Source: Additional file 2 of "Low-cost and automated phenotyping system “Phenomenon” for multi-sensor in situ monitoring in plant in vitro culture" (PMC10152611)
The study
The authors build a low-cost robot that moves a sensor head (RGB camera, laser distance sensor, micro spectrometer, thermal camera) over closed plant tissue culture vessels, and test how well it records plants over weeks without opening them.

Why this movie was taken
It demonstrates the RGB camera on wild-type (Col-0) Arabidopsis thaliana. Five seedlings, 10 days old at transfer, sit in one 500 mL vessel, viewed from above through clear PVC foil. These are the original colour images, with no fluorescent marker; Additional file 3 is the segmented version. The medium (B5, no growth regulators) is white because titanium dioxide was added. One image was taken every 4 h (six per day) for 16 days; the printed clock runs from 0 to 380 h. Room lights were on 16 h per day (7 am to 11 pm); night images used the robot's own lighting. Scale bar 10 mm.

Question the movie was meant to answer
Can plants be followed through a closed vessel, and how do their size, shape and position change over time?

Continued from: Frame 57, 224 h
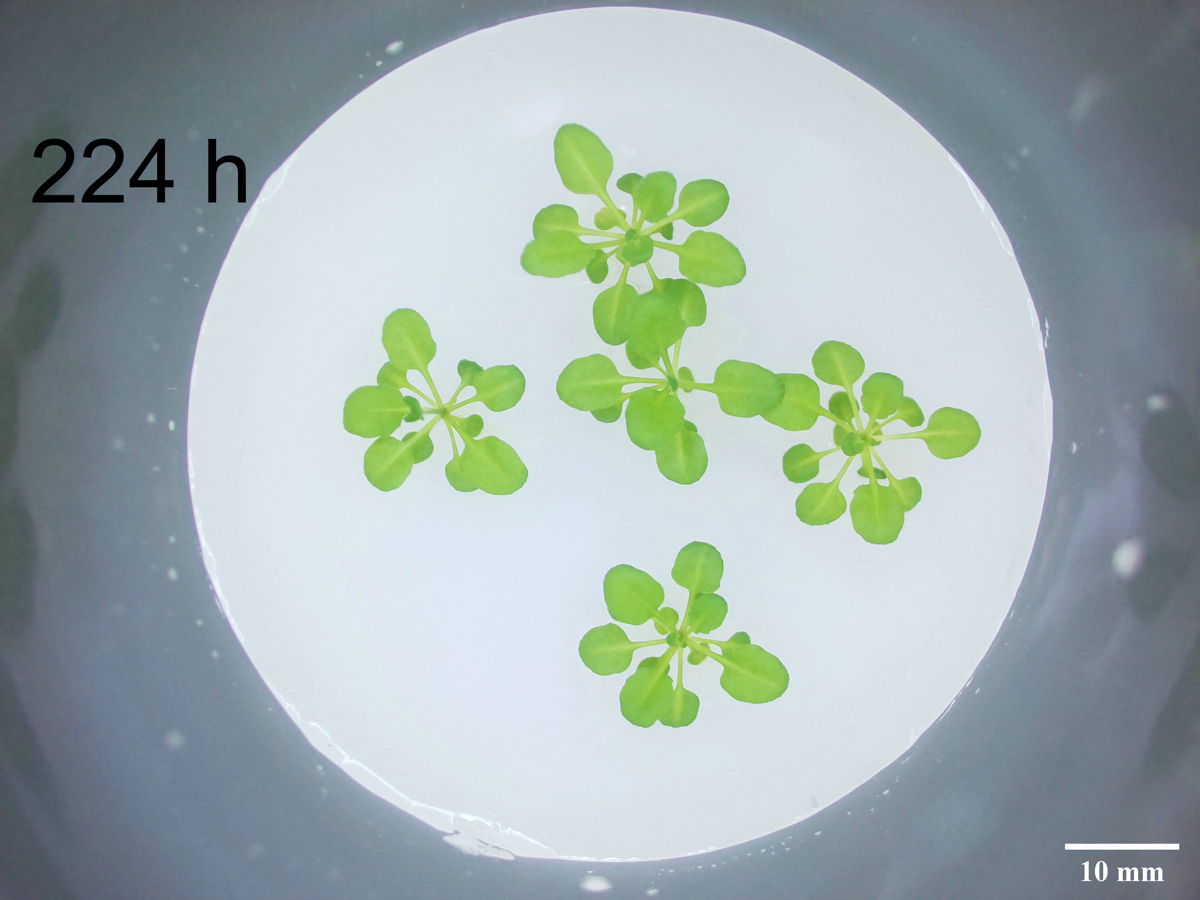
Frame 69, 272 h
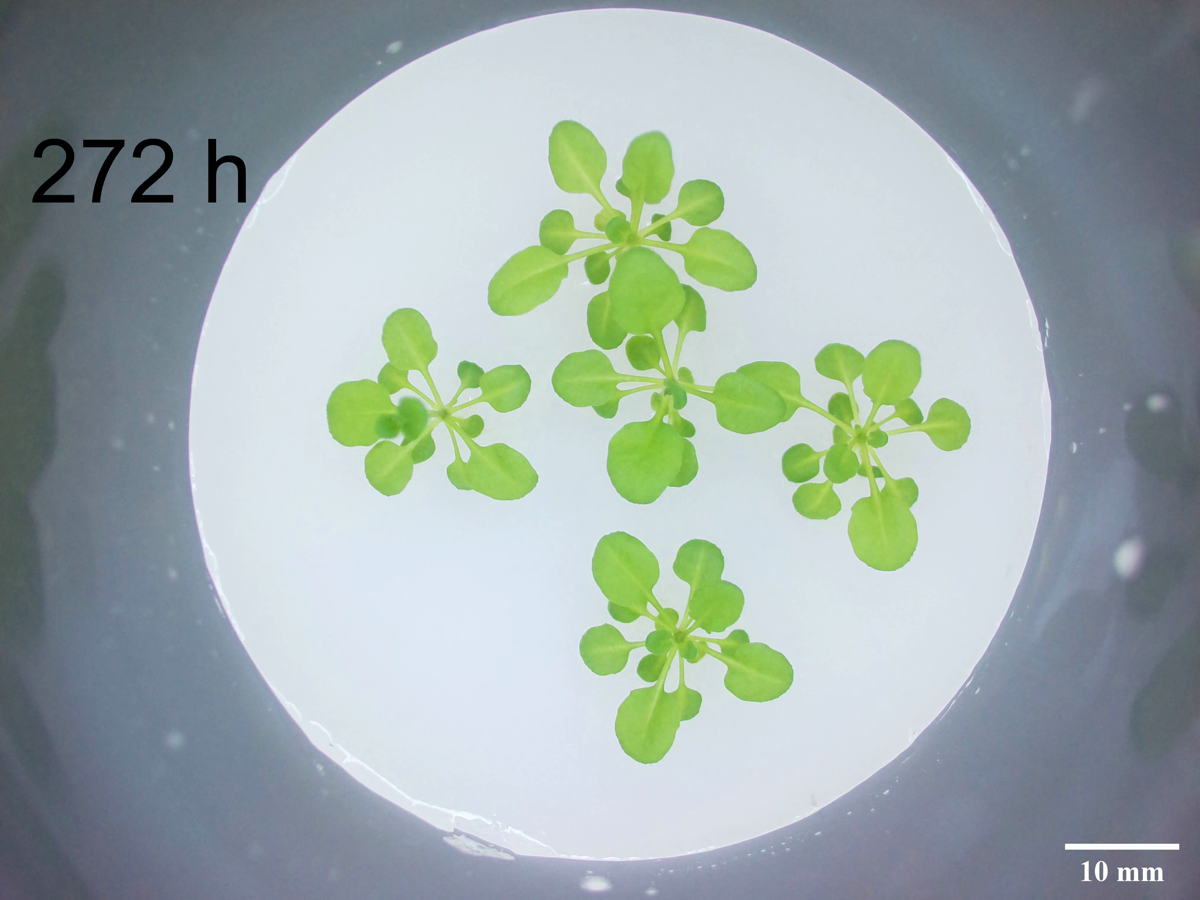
The left plant is probably bolting, its meristem now carried upward on an elongating stem. Its cluster of young organs enlarges and turns blurred by 260 h while the leaves beneath stay sharp, so it is nearer the camera, and a pale stalk joins it to the rosette centre. The cluster also swings nearer to and farther from that centre within a day. Flower buds cannot be resolved.

The other four plants keep growing as rosettes, mainly in their younger leaves. Spans increase from about 16 to 20 mm to about 18 to 24 mm, and visible area by nearly a fifth. In the lowest plant, two younger blades broaden and extend outward while an older one keeps its size; an older blade of the left plant also barely changes. These older leaves have probably matured as their cells stopped expanding, and may now export sugar to younger organs.

The central plant now holds one blade over the uppermost plant's leaf and almost to its centre, making local shading more likely. Leaf movement contributes: this blade was foreshortened in the night images at 252 and 256 h, then extended by 264 h, continuing the daily rhythm.

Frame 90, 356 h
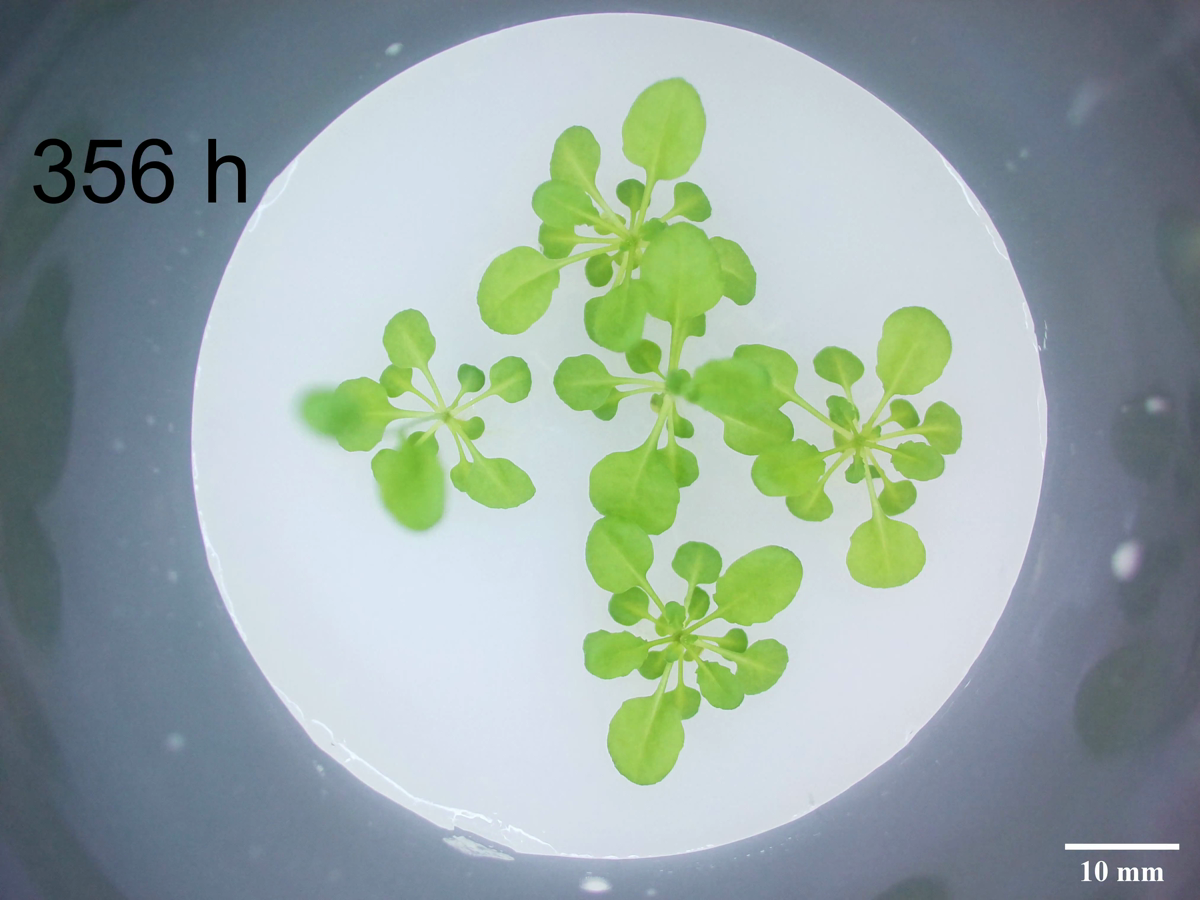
The central plant now bolts as well, and the left plant's stem carries its organs well clear of the rosette. In the central plant, the cluster of youngest organs forms rounded knobs, probably flower buds, beside a toothed leaf that enlarges and blurs as it rises nearer the camera; this is probably a stem-borne (cauline) leaf. The cluster moves toward the lowest plant in the first night image at 300, 324 and 348 h, by nearly 4 mm in the last two, showing a slender stalk. It is back near the rosette centre by the start of each lit period. Uneven cell elongation around the young stem probably bends it. The left plant's two raised blades are probably cauline leaves too, on a curved stalk visible in night images.

The other plants continue as rosettes. Spans reach about 21 to 25 mm, from 18 to 24 mm, and visible area rises by about a quarter, somewhat exaggerated by raised organs. In the uppermost, right and lowest plants, younger blades have become the largest, with toothed margins typical of adult leaves, while several older blades barely enlarge.

The central plant now meets the lowest, so the latter is no longer an isolated comparison. Its raised blade also covers leaves of the right plant, probably adding shade and hiding area from above.

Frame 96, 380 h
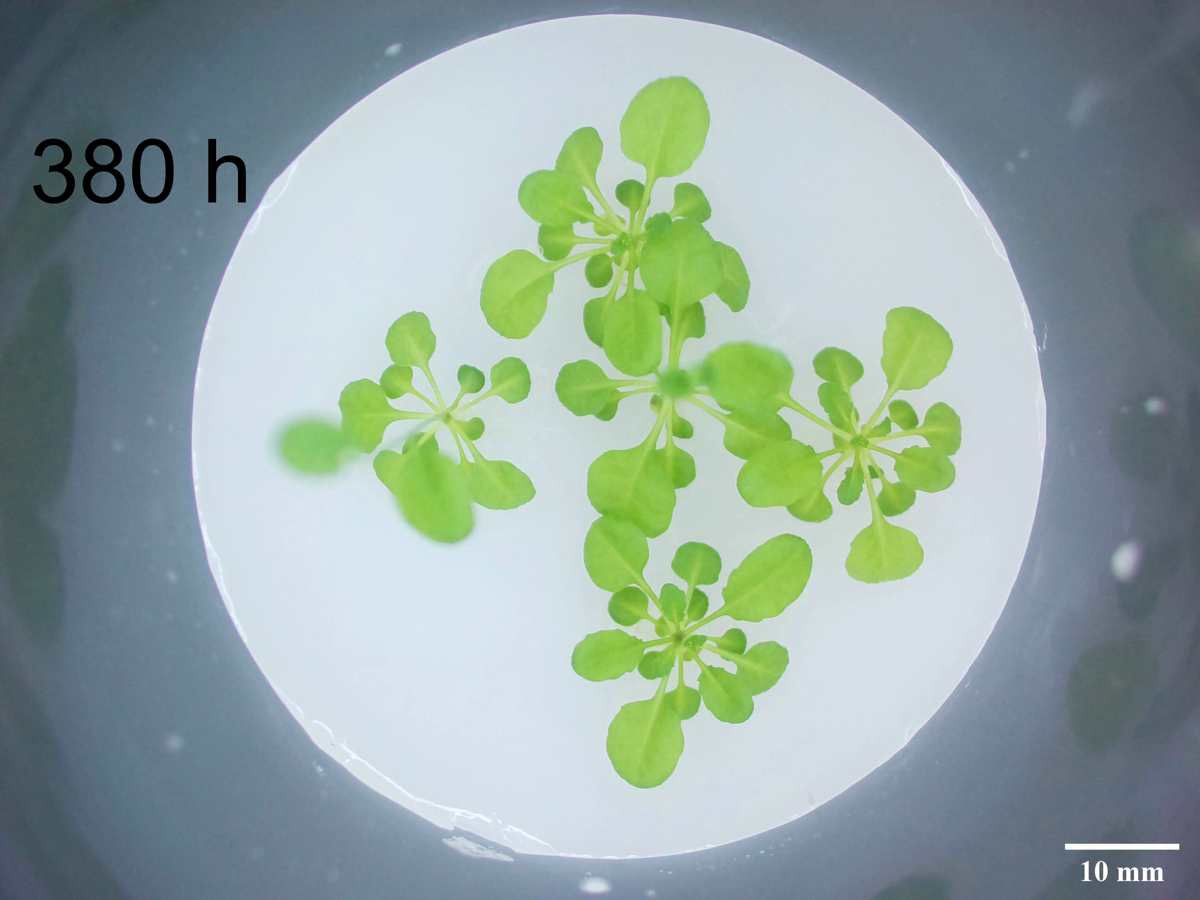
The central plant's flowering stem keeps elongating and swinging, and the remaining rosettes now probably show flower buds of their own. The central plant's blurred, knobbed cluster leaves the rosette centre, lies about 2 mm away by 364 h, and reaches about 5 mm toward the lowest plant in the night image at 372 h, exposing a slender stalk. It is still out at 376 h and back near the centre at 380 h, after lights-on. This repeats the swing of earlier nights, so it has a daily component. In other work, nutation of Arabidopsis stems is modulated over 24 h (PMC7151594); any faster nutation would be missed at 4 h sampling. Because the cluster is raised, its apparent displacement is somewhat exaggerated.

The left plant's outer raised blade moves farther outward, clear of the leaf beneath, on a blurred stalk. It is probably a cauline leaf on a leaning stem.

In the uppermost, right and lowest plants the centres now hold compact, domed clusters with bright highlights, probably young flower buds, ringed by small toothed leaves. Their stems have not visibly lifted them. No open flower is seen. Visible area rises by only about 5%, and raised organs look larger and displaced, so even this partly overstates growth.

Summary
Each Arabidopsis meristem adds leaves in a spiral, and turgor-driven cell expansion then carries their blades outward on lengthening petioles. Over the first day, leaf tilting outweighs growth. By 76 h the rosettes have clearly enlarged from about 8–9 mm to 10–13 mm, and by 148 h they span 13–16 mm, with oval, toothed blades suggesting the adult phase. Proportional growth is fastest in that second stretch, when visible leaf area doubles in about three days. By 272 h they reach 18–24 mm; younger leaves do most of the growing while several older ones stop. Over the whole movie visible area rises about sevenfold.

The plants also leave the vegetative phase, one after another. The left plant's apex moves out on a pale stalk by 224 h and is clearly raised by 260 h. The central plant follows from about 300 h, with probable buds. By 360–380 h the other three hold bud-like clusters without a visible stem. The central plant overlaps the uppermost from 120 h and meets the lowest by 356 h.

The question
The movie answers this partly, and the first half clearly. All five plants stay identifiable through the foil from 0 to 380 h. Condensation stays mainly at the wall, and a brief haze at 372 h softens the plants without hiding them. Frames at 0, 76, 148 and 272 h show rosette enlargement and changing leaf shape; 4 h sampling also catches daily tilting. Rosette bases stay nearly fixed apart from small early shifts, while leaf tips travel outward. Individual size becomes less certain once leaves overlap, as at 224 and 272 h. From about 260 h in the left plant, and later in the central one, raised, blurred organs look enlarged and displaced. Height, biomass and hidden leaf area cannot be read from this view alone.

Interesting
1. Leaves probably rise toward night and spread after lights-on. The two robot-lit images in each 24 h mark the 8 h night, and blades are drawn in then. Yet from day 4 to day 9 visible area already falls by about 1 to 8% between two room-lit images late in the day, before darkness. This hints that the clock anticipates night. In other work, wild-type leaves in 16 h days stand highest at night (PMC13578868). Early swings fit less neatly. Constant light and clock mutants, with depth imaging, would separate clock from light control.

2. The left plant, well separated from its neighbours, bolts days before the others. Its basal rosette hardly widens between 272 and 380 h, perhaps because growth shifts to the stem. Bolting is well supported; the reallocation is a guess, as is any effect of spacing. The central plant's stem leans the same way in the first image of four successive nights and returns after lights-on. Side views every few minutes, leaf counts and a flowering reporter such as FT would test these.

3. The central plant's blades settle over three neighbours, which may shade them. Whether they respond is unknown, since growth alone explains the contact. Varying spacing, with phytochrome B mutants and petiole measurements, would test it.

